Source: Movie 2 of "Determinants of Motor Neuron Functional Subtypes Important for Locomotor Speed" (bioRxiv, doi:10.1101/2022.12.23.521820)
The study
The authors use single-cell RNA sequencing and CRISPR mutants in zebrafish to ask how motor neurons that drive fast or slow muscle acquire their identities. Two transcription factors they test by loss of function are Prdm16 and Mecom.

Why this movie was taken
It is part of the behavioural examination of the mutants. It shows prdm16-/- larvae, filmed at 5 days post fertilization, swimming freely in a water-filled glass cuvette. These larvae have no inflated swim bladder. Larvae were filmed in groups of 8. The method describes infrared back-lit, greyscale video with no fluorescent marker, at 40 Hz (1 ms exposure), with a field of view of about 2 x 2 cm; pitch is measured relative to horizontal. The movie is one panel with six series of swim bouts joined together, so it is not continuous and jumps may be cuts. Playback speed is not stated; many frames are repeats. The yellow box in some frames is not explained. No clock or scale bar is visible.

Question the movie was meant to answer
How do larvae lacking prdm16 move and orient their bodies when swimming freely?

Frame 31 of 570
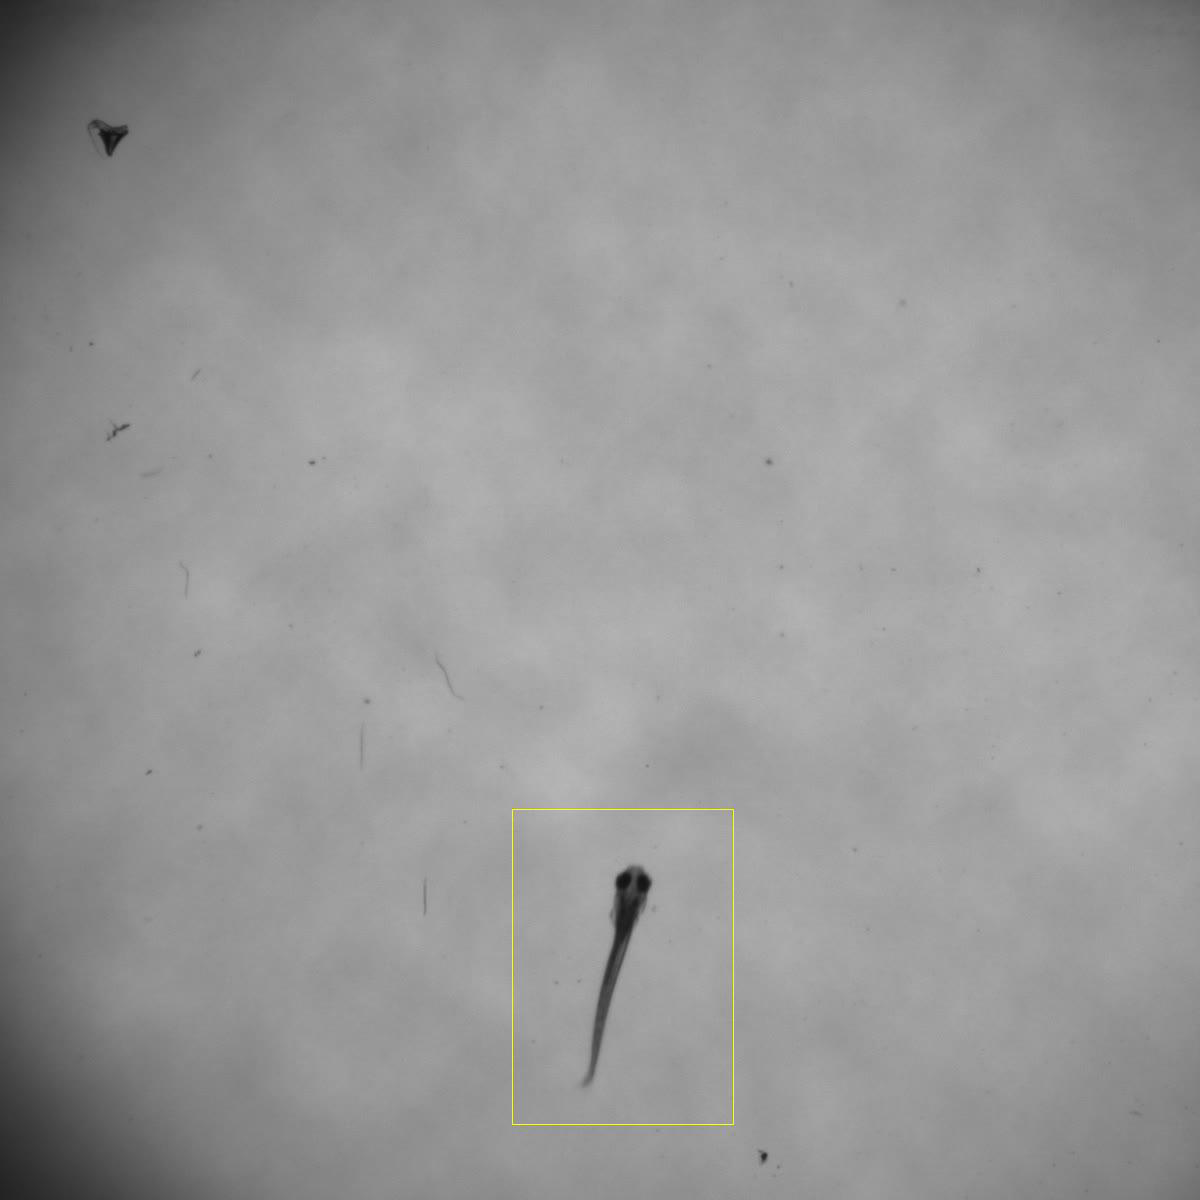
A 5-day zebrafish larva swims in short bouts: spinal circuits alternately excite motor neurons on the left and right, and these drive the fast and slow axial muscle that sweeps the tail. Between bouts a larva mostly coasts and drifts. In wild-type larvae, other work shows that the utricle of the inner ear senses tilt, and hindbrain pathways adjust the trunk, fins and bout timing to keep the body near horizontal, while a gas-filled swim bladder offsets the weight of the denser tissues. This larva lacks Prdm16, a transcription factor being tested for a role in motor neuron identity, and its swim bladder is not inflated, so it should be denser than water and have to swim to hold depth.

Here the mutant points steeply nose-up, close to vertical, low in the field. Both pigmented eyes show side by side, so its dorsal or ventral surface faces the camera rather than its flank. The trunk is nearly straight with a gentle bend toward the tail tip, which fits a weak tail beat or the end of one; a single frame cannot say whether it is climbing, gliding or sinking. The posture could come from thrust directed upward to counter sinking, from poor balance, or from altered motor output, and missing buoyancy complicates any motor neuron explanation.

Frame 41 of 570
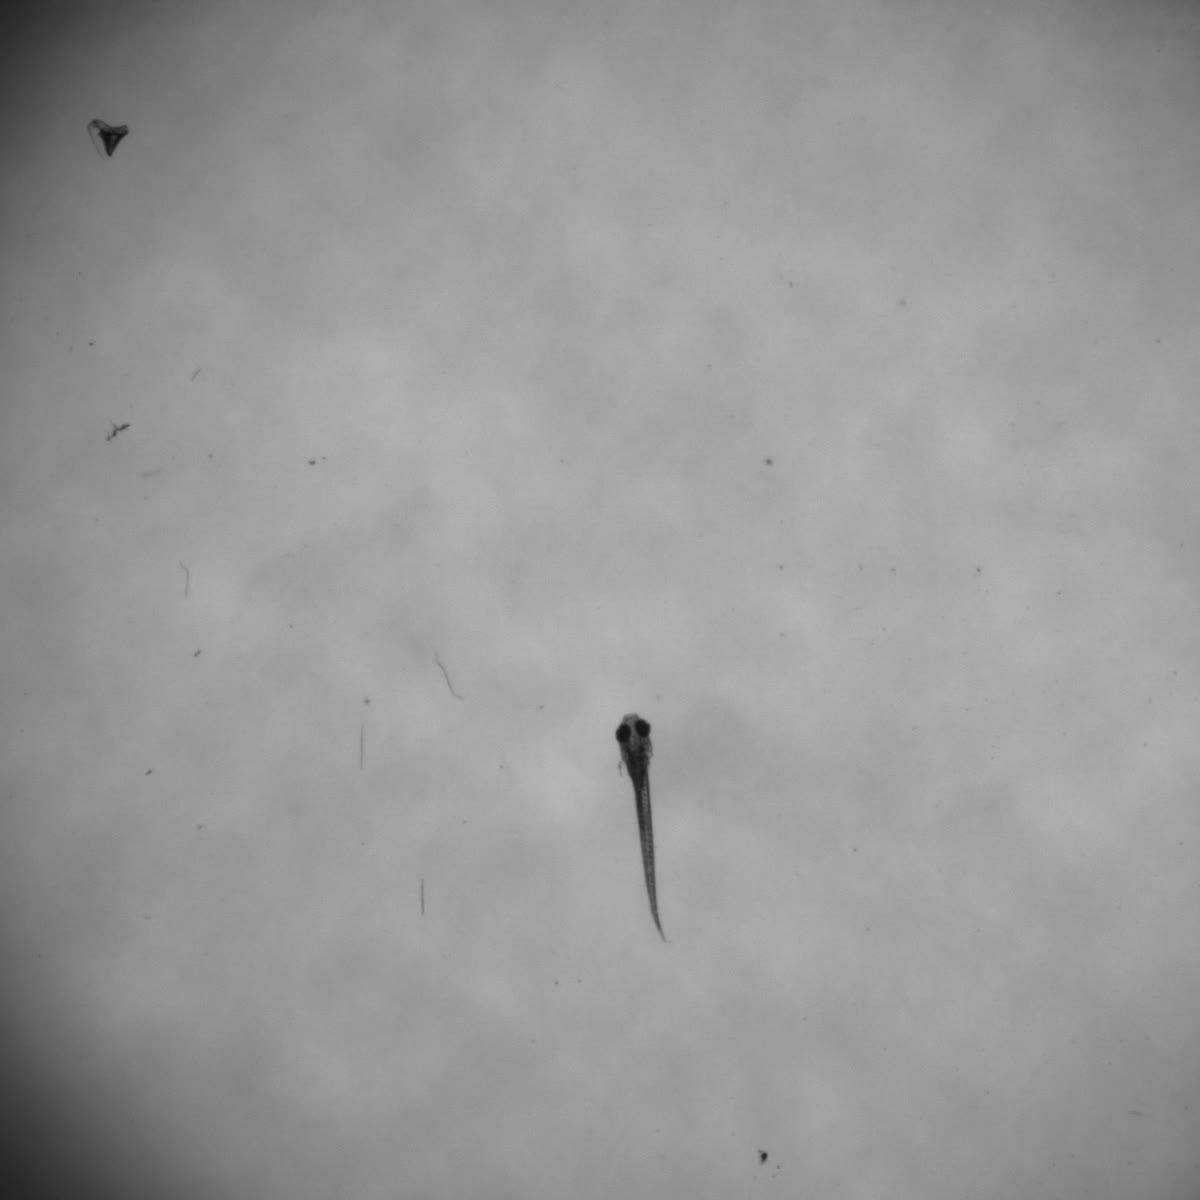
The mutant fires a swim bout that drives it almost straight up, so the steep posture is now tied to climbing. It rises only slightly while its trunk straightens, then throws its body into a strong S: head and tail swing to the same side while the trunk bulges the other way and the tip curls back. Opposite bends at different levels fit a wave of left-right motor neuron activity travelling tailward, as known from other larval swimming work. The tail blurs, so it is moving fast, and most of the climb, totalling roughly three-quarters of a body length, follows this bend.

The larva ends nearly straight. Its long axis has swung by just over 20 degrees, from about 13 degrees on one side of vertical to about 10 degrees on the other. Without Prdm16 it can thus still make a vigorous bend and useful thrust, though the frames cannot say which motor neurons or muscle fibres contributed. Climbing probably offsets sinking from its uninflated bladder; faulty posture control remains possible.

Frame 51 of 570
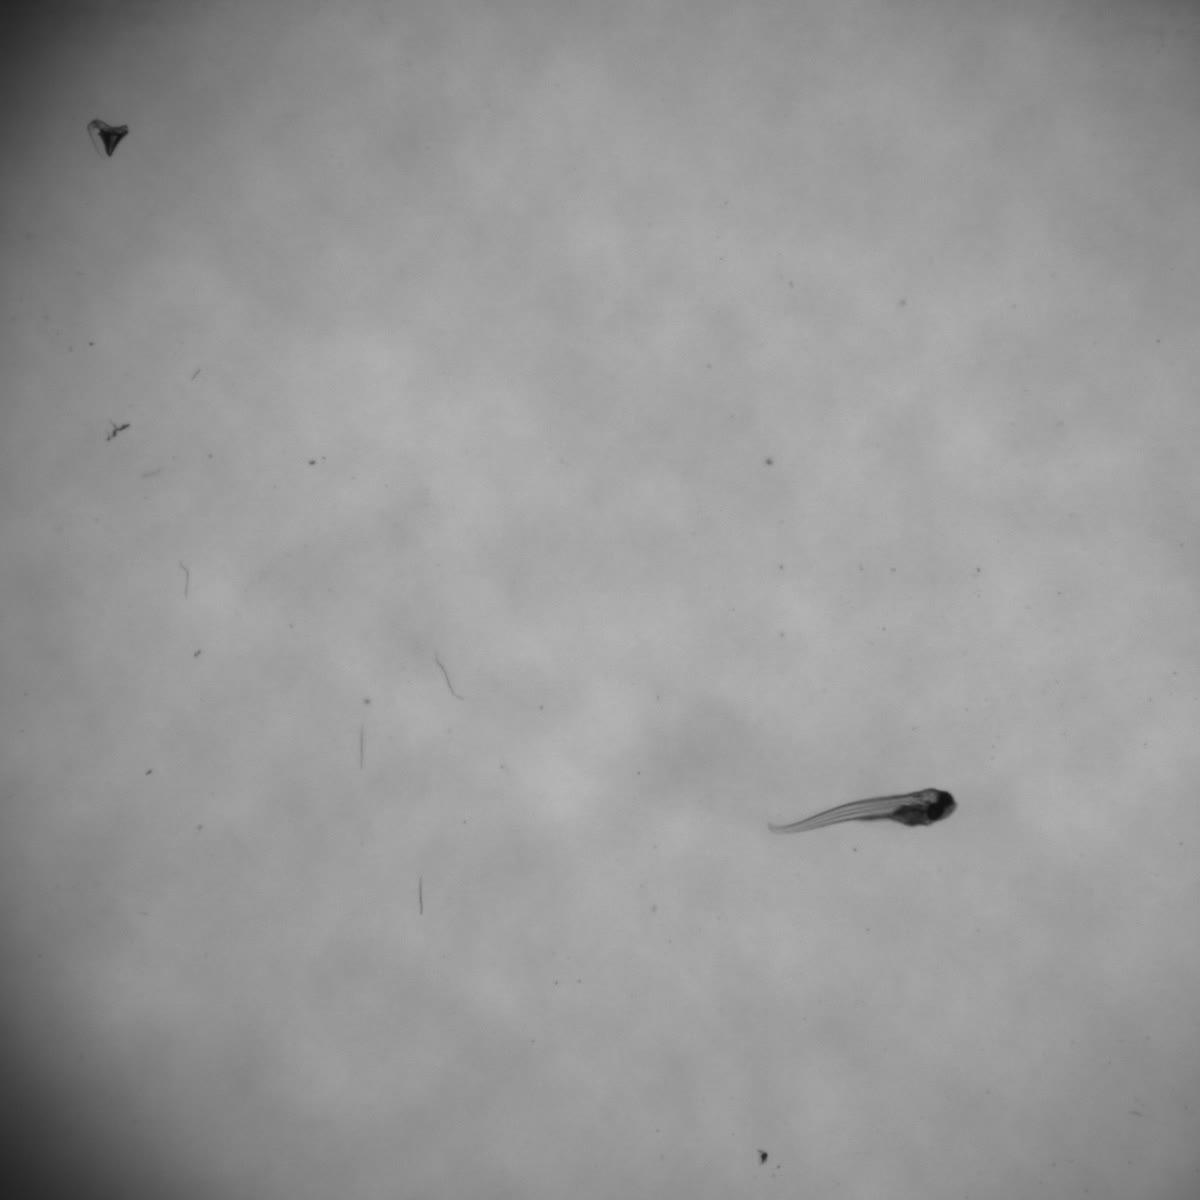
The mutant stops climbing and turns sharply, using asymmetric axial muscle contraction to swing from near-vertical to near-horizontal. It first hangs almost straight and slips slightly tail-first, supporting the idea that it sinks without an inflated bladder. It then throws its trunk into a deep bend; because its dorsal or ventral surface still faces us, this is a sideways bend, probably driven by strong motor neuron activity on one side. A tail wave follows and carries the larva more than a body length sideways, with a small loss of height.

The turn leaves the larva lying on its side, both eyes visible; it then rolls until the eyes overlap and its belly points down, ending about 10 degrees nose-up. Vestibular righting through trunk or fins probably contributes, though passive torque is possible. The steep posture is therefore not fixed: without Prdm16, this larva can still turn vigorously and reach a near-normal orientation.

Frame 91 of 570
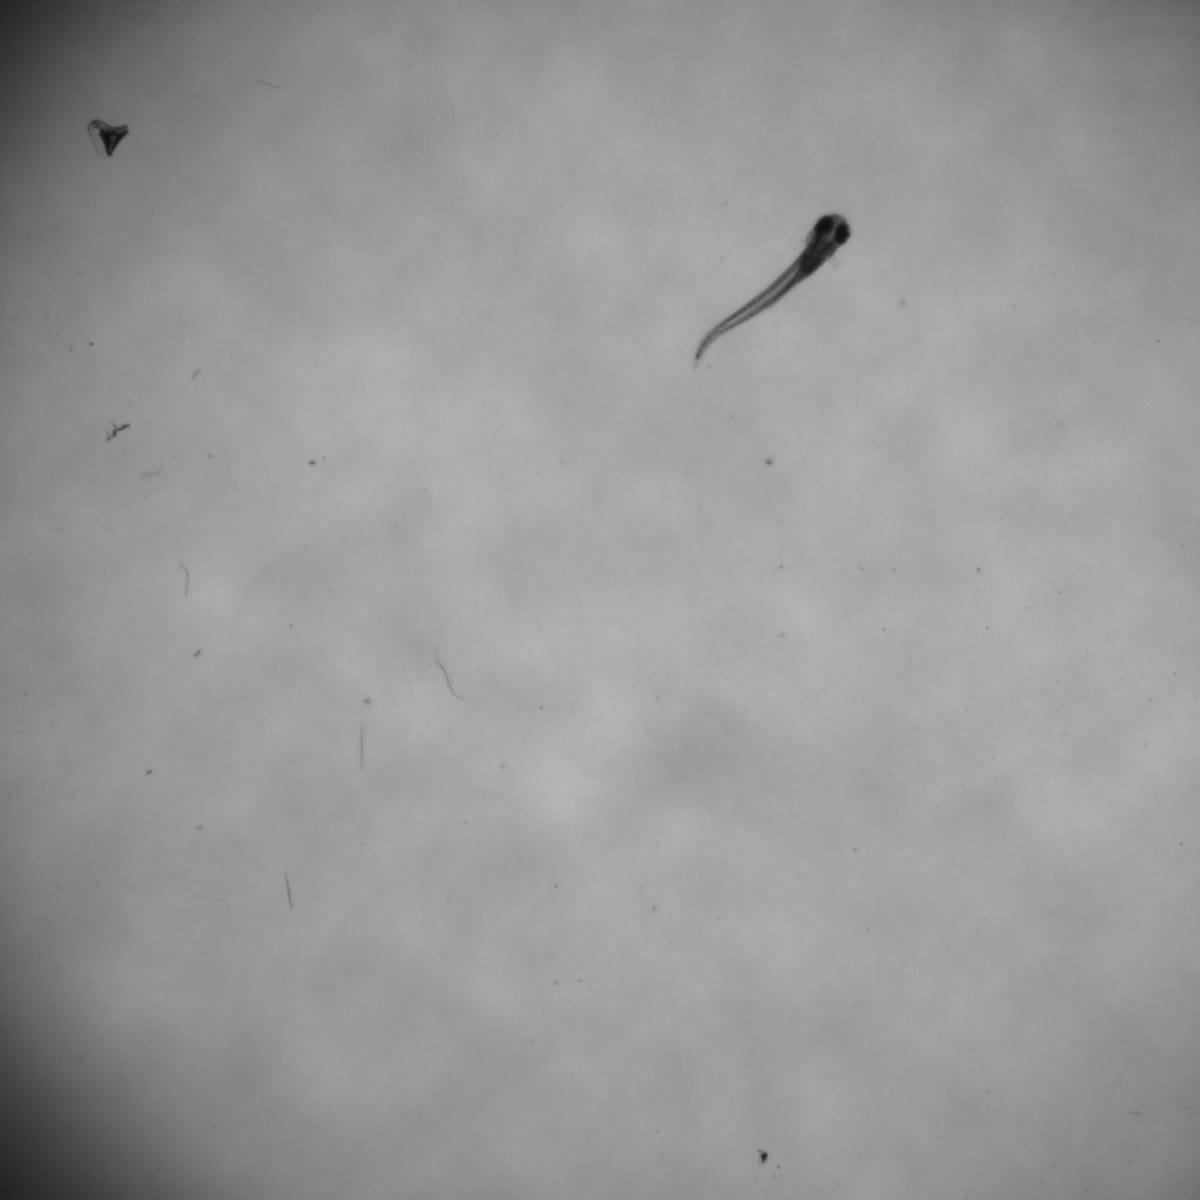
The mutant spends one vigorous sequence gaining height, then turns at the top and sinks. From its near-horizontal pose it flicks its tail, pitches nose-up and climbs nearly four body lengths. On the way its nose tips past vertical, reaching about 45° over, with the belly on the upper side, so thrust carries it into partial inversion. Deep S-bends then bring both eyes into view, and it reaches the top of the field almost vertical. Such a climb needs sustained axial thrust, so loss of Prdm16 has not abolished strong swimming, though this does not show which motor neurons drove it.

A last bend at the top swings it to about 45° nose-up on the other side, still rolled with both eyes visible. It then drops nearly a body length while drifting a third of one headward. Three weak bouts, bending mainly the caudal trunk, each almost halt the fall without regaining height; it sinks whenever the tail is straight. Sinking fits missing swim-bladder buoyancy, and steep pitch here does not mean climbing. Inversion during a strong climb makes a posture-control fault worth considering.

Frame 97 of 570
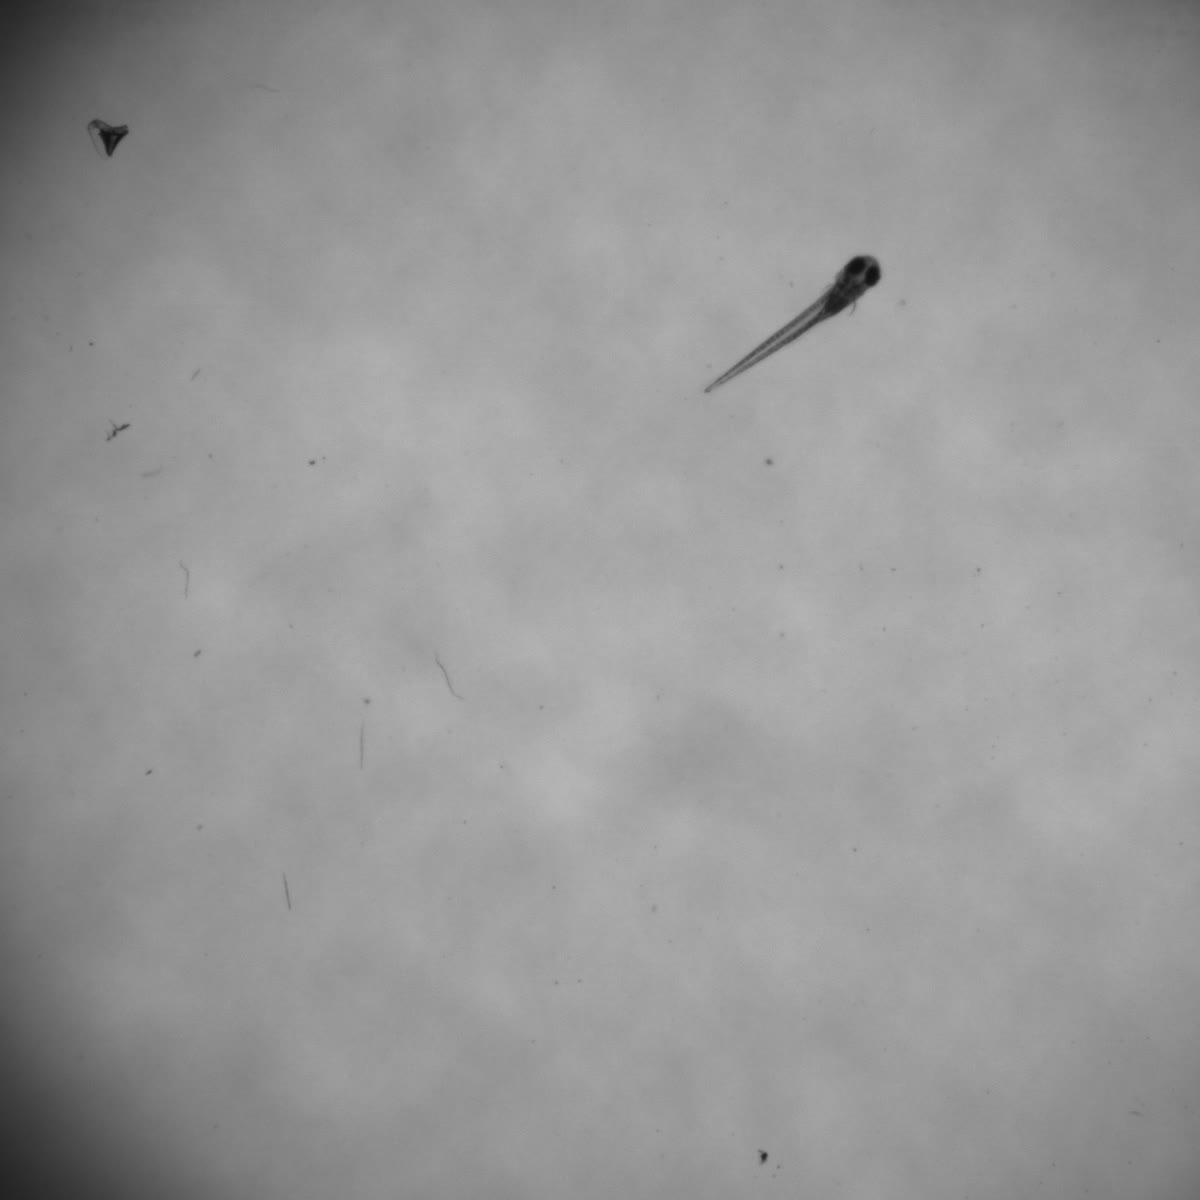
The mutant interrupts its sinking with a weak swim bout, then falls again. The tail tip swings one way, back and then recurves, blurring while the head and front trunk hardly move. Left and right motor neurons are therefore probably alternating, with the visible bending mostly in the caudal trunk. During these beats the larva advances about a fifth of a body length horizontally and loses little height. Once the tail straightens, headward travel stops and the larva drops faster.

Despite its 40° nose-up posture, this gentle thrust slows the fall but gains no height, unlike the large-bend climbs. Missing bladder gas explains the renewed sinking best. Pitch eases by a few degrees after the beats end; passive nose-down rotation between bouts is known in wild-type larvae. The larva stays partly rolled, both eyes visible, with no clear righting. Weak thrust could reflect a routine slow swim as easily as altered motor neurons.

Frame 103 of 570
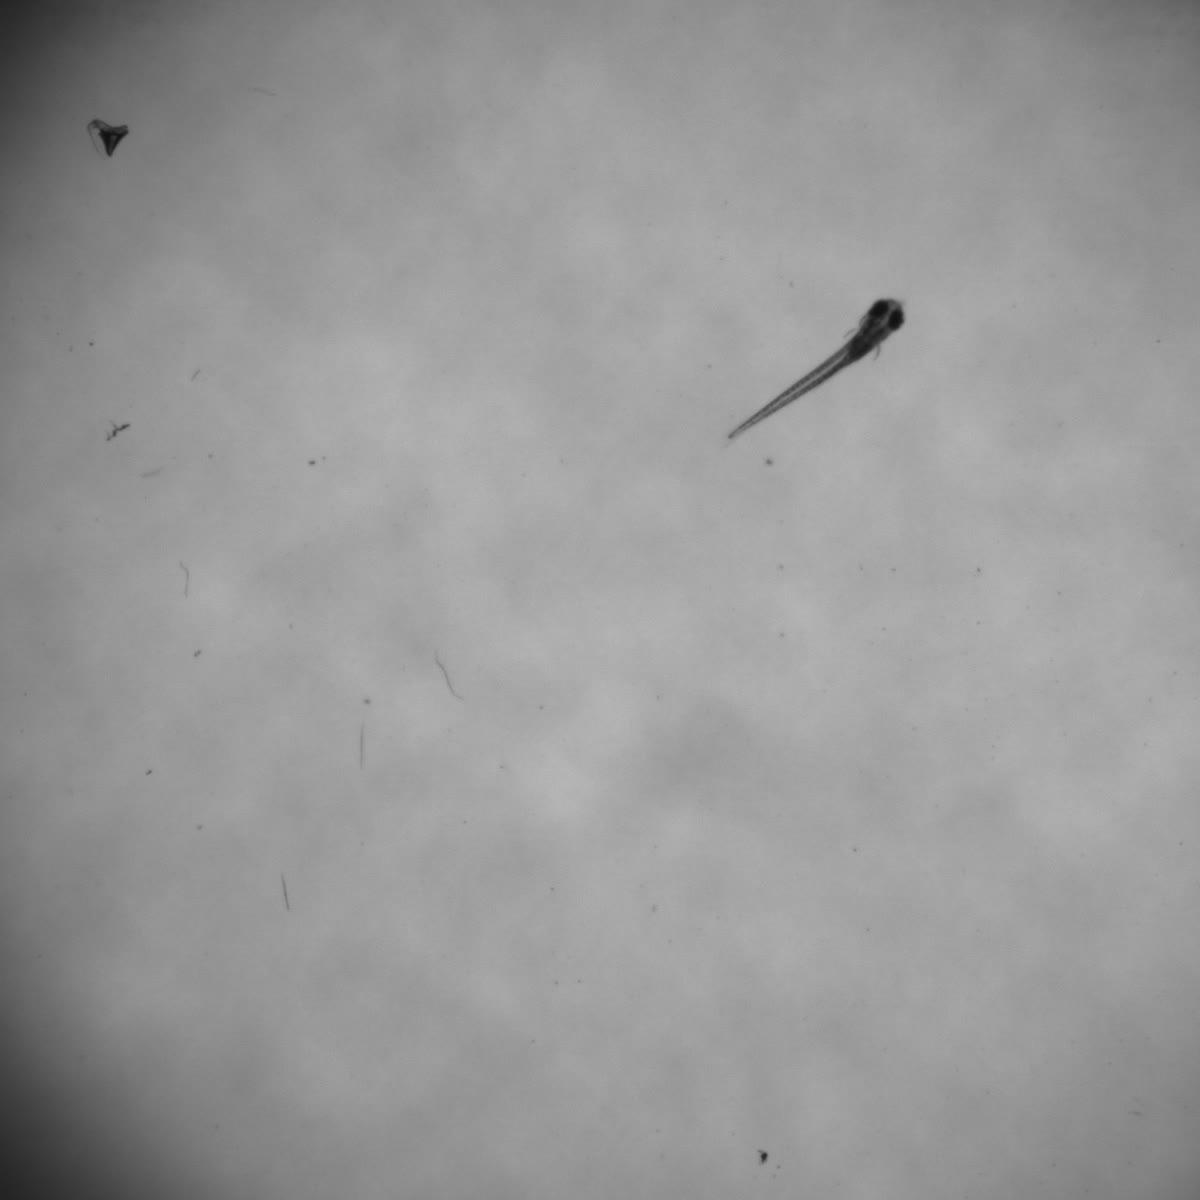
The mutant fires another brief bout much like the last, again slowing its sinking without gaining height. The caudal trunk bends strongly to one side, the tip blurs as it sweeps through, then hooks the other way and straightens, while the head and front trunk stay nearly still. Motor neurons on the two sides probably alternate again, although the frame sampling may miss some beats. In other work on larval zebrafish, slow, weak swimming relies mainly on slow muscle, with fast muscle added as strength rises (PMC11697752); this movie cannot show which units were recruited here.

While the tail beats, the larva advances about an eighth of a body length horizontally and barely drops; once straight, it falls nearly vertically, as expected without bladder gas. Its pitch, near 38°, and its partial roll end almost unchanged, so this bout corrects neither. Both pectoral fins now stand slightly away from the body, perhaps stabilizing or braking, but they show no clear stroke.

